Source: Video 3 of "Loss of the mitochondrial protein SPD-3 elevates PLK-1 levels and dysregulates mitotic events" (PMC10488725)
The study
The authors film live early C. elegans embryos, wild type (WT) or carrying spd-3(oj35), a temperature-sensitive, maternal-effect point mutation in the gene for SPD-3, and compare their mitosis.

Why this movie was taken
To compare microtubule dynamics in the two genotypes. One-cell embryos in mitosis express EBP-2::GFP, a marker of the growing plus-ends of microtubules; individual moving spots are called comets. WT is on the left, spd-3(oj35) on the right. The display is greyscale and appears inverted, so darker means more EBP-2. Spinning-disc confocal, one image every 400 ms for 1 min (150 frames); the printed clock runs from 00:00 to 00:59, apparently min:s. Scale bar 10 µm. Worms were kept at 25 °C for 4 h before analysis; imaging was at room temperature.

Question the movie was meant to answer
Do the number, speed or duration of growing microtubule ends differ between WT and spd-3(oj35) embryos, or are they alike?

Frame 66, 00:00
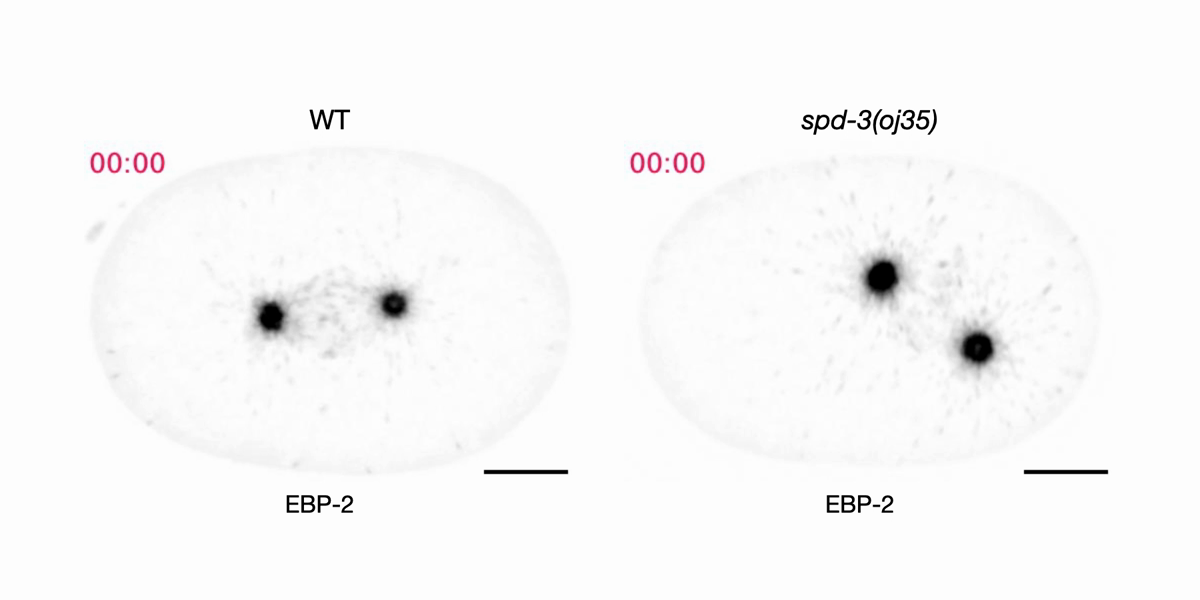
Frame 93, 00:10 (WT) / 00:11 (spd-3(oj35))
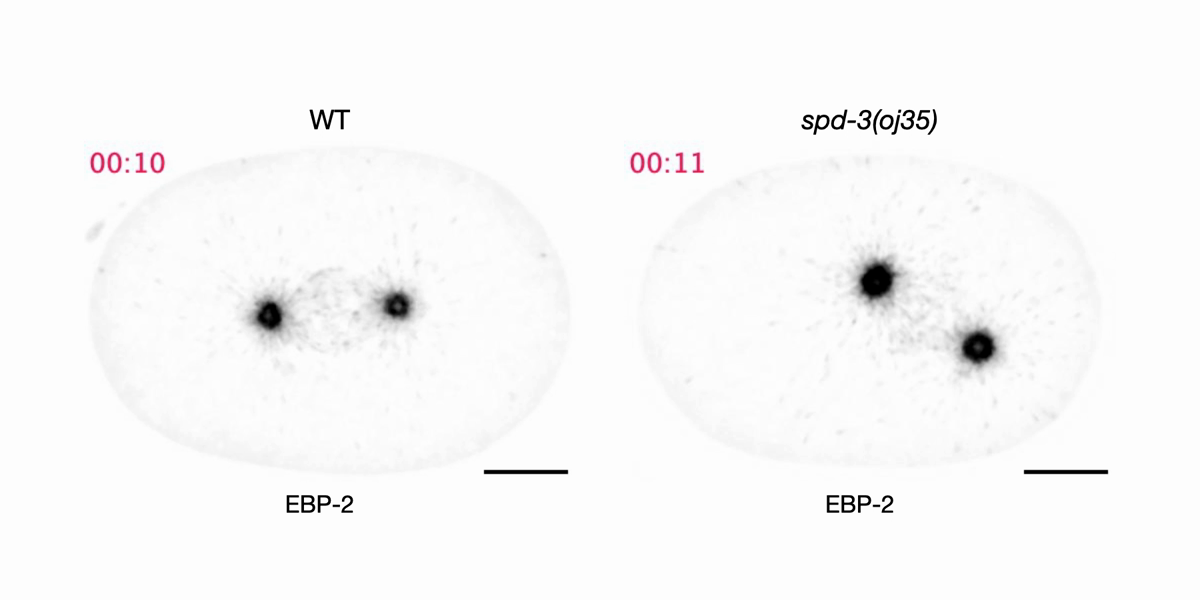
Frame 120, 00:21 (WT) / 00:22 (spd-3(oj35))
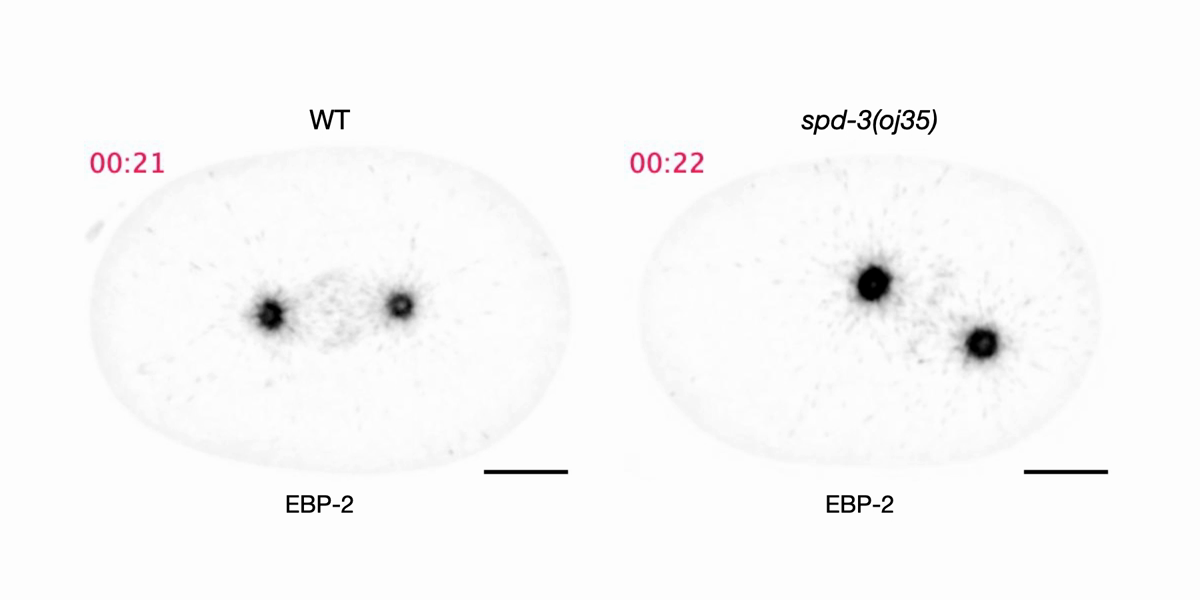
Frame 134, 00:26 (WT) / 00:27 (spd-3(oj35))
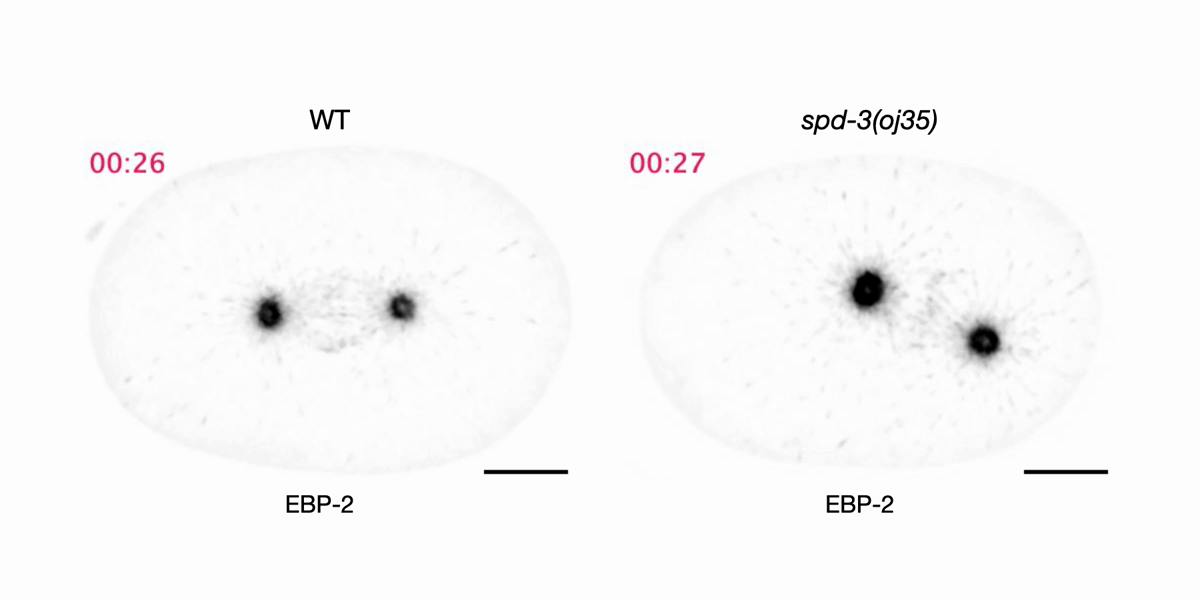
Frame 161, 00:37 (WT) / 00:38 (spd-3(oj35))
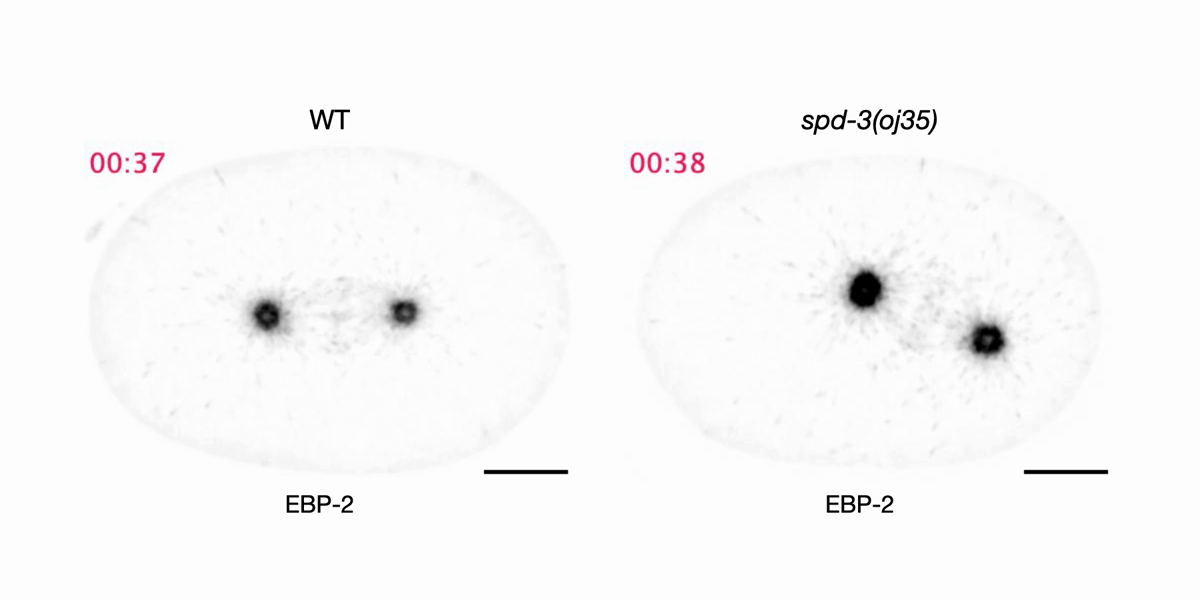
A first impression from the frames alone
The mutant spindle corrects its tilt in bursts while its off-centre position stays almost fixed. Seen: the tilt falls from about 37° to about 12° in one minute, with a fast phase near 22-27 s, a stall near 32-43 s and a restart. The lead alternates between the inner and outer pole, and the midpoint stays 6-7 µm off-centre. Established: alignment and centring in this embryo both depend largely on dynein and astral microtubules, so they often fail together. Inference: turning and centring may be mechanically separable in this mutant. A torque could come from intermittent pulls on either aster, while the net axial force stays balanced. Simple geometry is a rival explanation: as a spindle near one end lengthens, the egg's narrowing end could steer it into line.

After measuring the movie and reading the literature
Off-centre mutant spindle turns into line unevenly
In one mutant worm egg, the tilted chromosome-separating machine swings about 25 degrees towards the egg's long axis in a minute, unevenly and while staying off-centre; two other untreated mutant eggs also turned late, but the steady position held in only one of the two tracked, and late recovery is known for related mutants.

The cause could not be tested: this is one mutant egg in one plane, with no force or dynein measurement, and no other movie is sampled fast enough to show bursts.

The observation holds. The tilt falls from 36.4 to 11.9 degrees in one minute as the spindle lengthens from 14.1 to 17.5 um, with its midpoint 6.3-7.1 um off-centre. The turn is fast at 14-18, 23-30 and 43-50 s and still at 32-43 s. Noise and egg drift are far smaller. The lead shifts from the inner to the outer pole, but two of the three fast phases are shared about equally; and a straight line already fits with R2 = 0.975.

Late turning was seen in 2 of 3 further untreated mutant eggs: tracked in Video 2, by eye in Video 5. Video 8 shows only the final part. Of two RNAi eggs, the mad-3 one turned partly and the mad-2 one did not.

A nearly fixed midpoint was seen in 0 of 2 other tracked turning eggs. In Video 2 it moved outward by 1.8 um during the early turn, then 2.7 um back towards the centre during the fastest turn. The mad-3 egg turned and shifted together; the mad-2 egg shifted without aligning. The relation between turning and centring therefore varies, and one egg does not show that this mutant separates them.

Nor are discrete pulls shown. WT-sized wobble added to a steady turn fails to give the stall and fast phase, 1.5 times rarely does, and doubled wobble does. The scale was chosen afterwards and rests on one WT egg. Larger ordinary wobble is allowed, not proven.

Elongation alone would leave 28.5 degrees here, though it nearly accounts for the early turn in Video 2; later in that egg the spindle turned while shortening. An out-of-plane component is untested: the two poles' saturated areas change in opposite senses, and Video 8's second pole appears only late.

The source paper reports impaired rotation and misalignment, averaging 22.8 degrees at anaphase onset in 11 embryos, and separates rotated from non-rotated spindles. Its figure for this experiment, S3, plots comets only. Several other figures and full Methods were not viewed.

The nearest paper opened, PMC5552355, already shows off-centre spindles recovering alignment after failed rotation in dynactin mutants; spd-3(oj35) has less DNC-2 dynactin. The dynein link here is inference. What is left as new is the uneven time course in one egg: a new case of a known kind. Tracking tilt and midpoint in 3D, every second, in ten or more mutant eggs would decide.

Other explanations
(1) Elongation steering, about 15% as main cause. Against: with sideways pole separation fixed, elongation alone would leave the tilt at 28.5 deg, not 11.9; elongation continues in the stall (0.79 um in 32-43 s), r = -0.09 with turn rate; in V2 tilt fell from 20.6 to 9.7 deg while length fell from 17.6 to 16.1 um (165-225 s). For: in V2 from 0 to 150 s, length 11.3 to 17.5 um would alone lower 45.3 deg to about 27, close to the 24.5 seen, so it may explain that early part. Shape or cortex contact not tied to elongation is open. (2) Turning mechanically separable from centring as a property of this mutant, with discrete pulls, about 15%. For: midpoint moves 0.4 um while tilt falls 25 deg; in V2 from 0 to 150 s tilt falls while the midpoint moves outward 5.2 to 7.0 um. Against: V2 fastest turn (18.8 to -4.3 deg, 180-270 s) came with a 2.7 um shift towards the centre (position relative to a fixed point, egg outline not fitted); mad-3 egg 80s to 40 deg came with an about 31 px (about 5.7 um) shift the same way; mad-2 egg shifted without aligning (egg deformation not removed). (3) Out-of-plane turning contributes, about 10%: untested here (single plane, display saturated). Saturated area rose at the inner pole (606 to 783 px) and fell at the outer (571 to 469), which could be focus change as well as growth or bleaching; V8's second pole is missing from the projection until late, so out-of-plane spindles may occur in this mutant. Against: both poles remain visible as compact discs. (4) Noise, drift or frame artefact, below 2%.

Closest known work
PMC5552355 (opened) is nearest: in dynactin p150 mutants centration is slow and rotation defective, the spindle assembles in the posterior half, and orientation recovers in prometaphase, largely aligned at anaphase onset. Same: late alignment of an off-centre spindle; its delta-exon 4-5 mutant, with normal centration but defective rotation, and its gpr-1/2 RNAi result already separate the two processes. Left as new: the uneven 0.4 s time course in one spd-3(oj35) egg. PMC5071606 (opened): spindle position and angle fluctuate in WT metaphase, correlation time about 15 s, with larger transverse fluctuations in zyg-9 RNAi; centred, aligned spindles only. PMC13340844 (opened): zyg-8 loss weakens centring and gives misoriented late-anaphase spindles; opposite outcome. PMC10488725: source, opened. PMC11194556: abstract in search only, not opened; whole-cell rotation, and here the egg outline does not turn. Dinkelmann et al. 2007, the original spd-3 spindle paper, was searched for, not found and not read.

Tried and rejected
Threshold dependence of tracking (three agree); egg drift (ellipse fits); repeated frames (frozen opening, frames 1-65; 66-67 near-duplicate; frames 68-214 change steadily); elongation alone; WT-sized wobble on a steady turn (rejected); first threshold outline of the egg was clipped and contaminated by the clock and replaced by edge-fitted ellipses; brightest-spot tracking in V2 was noisy and replaced by centroids; V1 uninformative. Not run for lack of calls: pole tracking in V5 and V8, egg-outline registration in V2/V3. Not possible: 3D or force tests, and burst tests elsewhere.

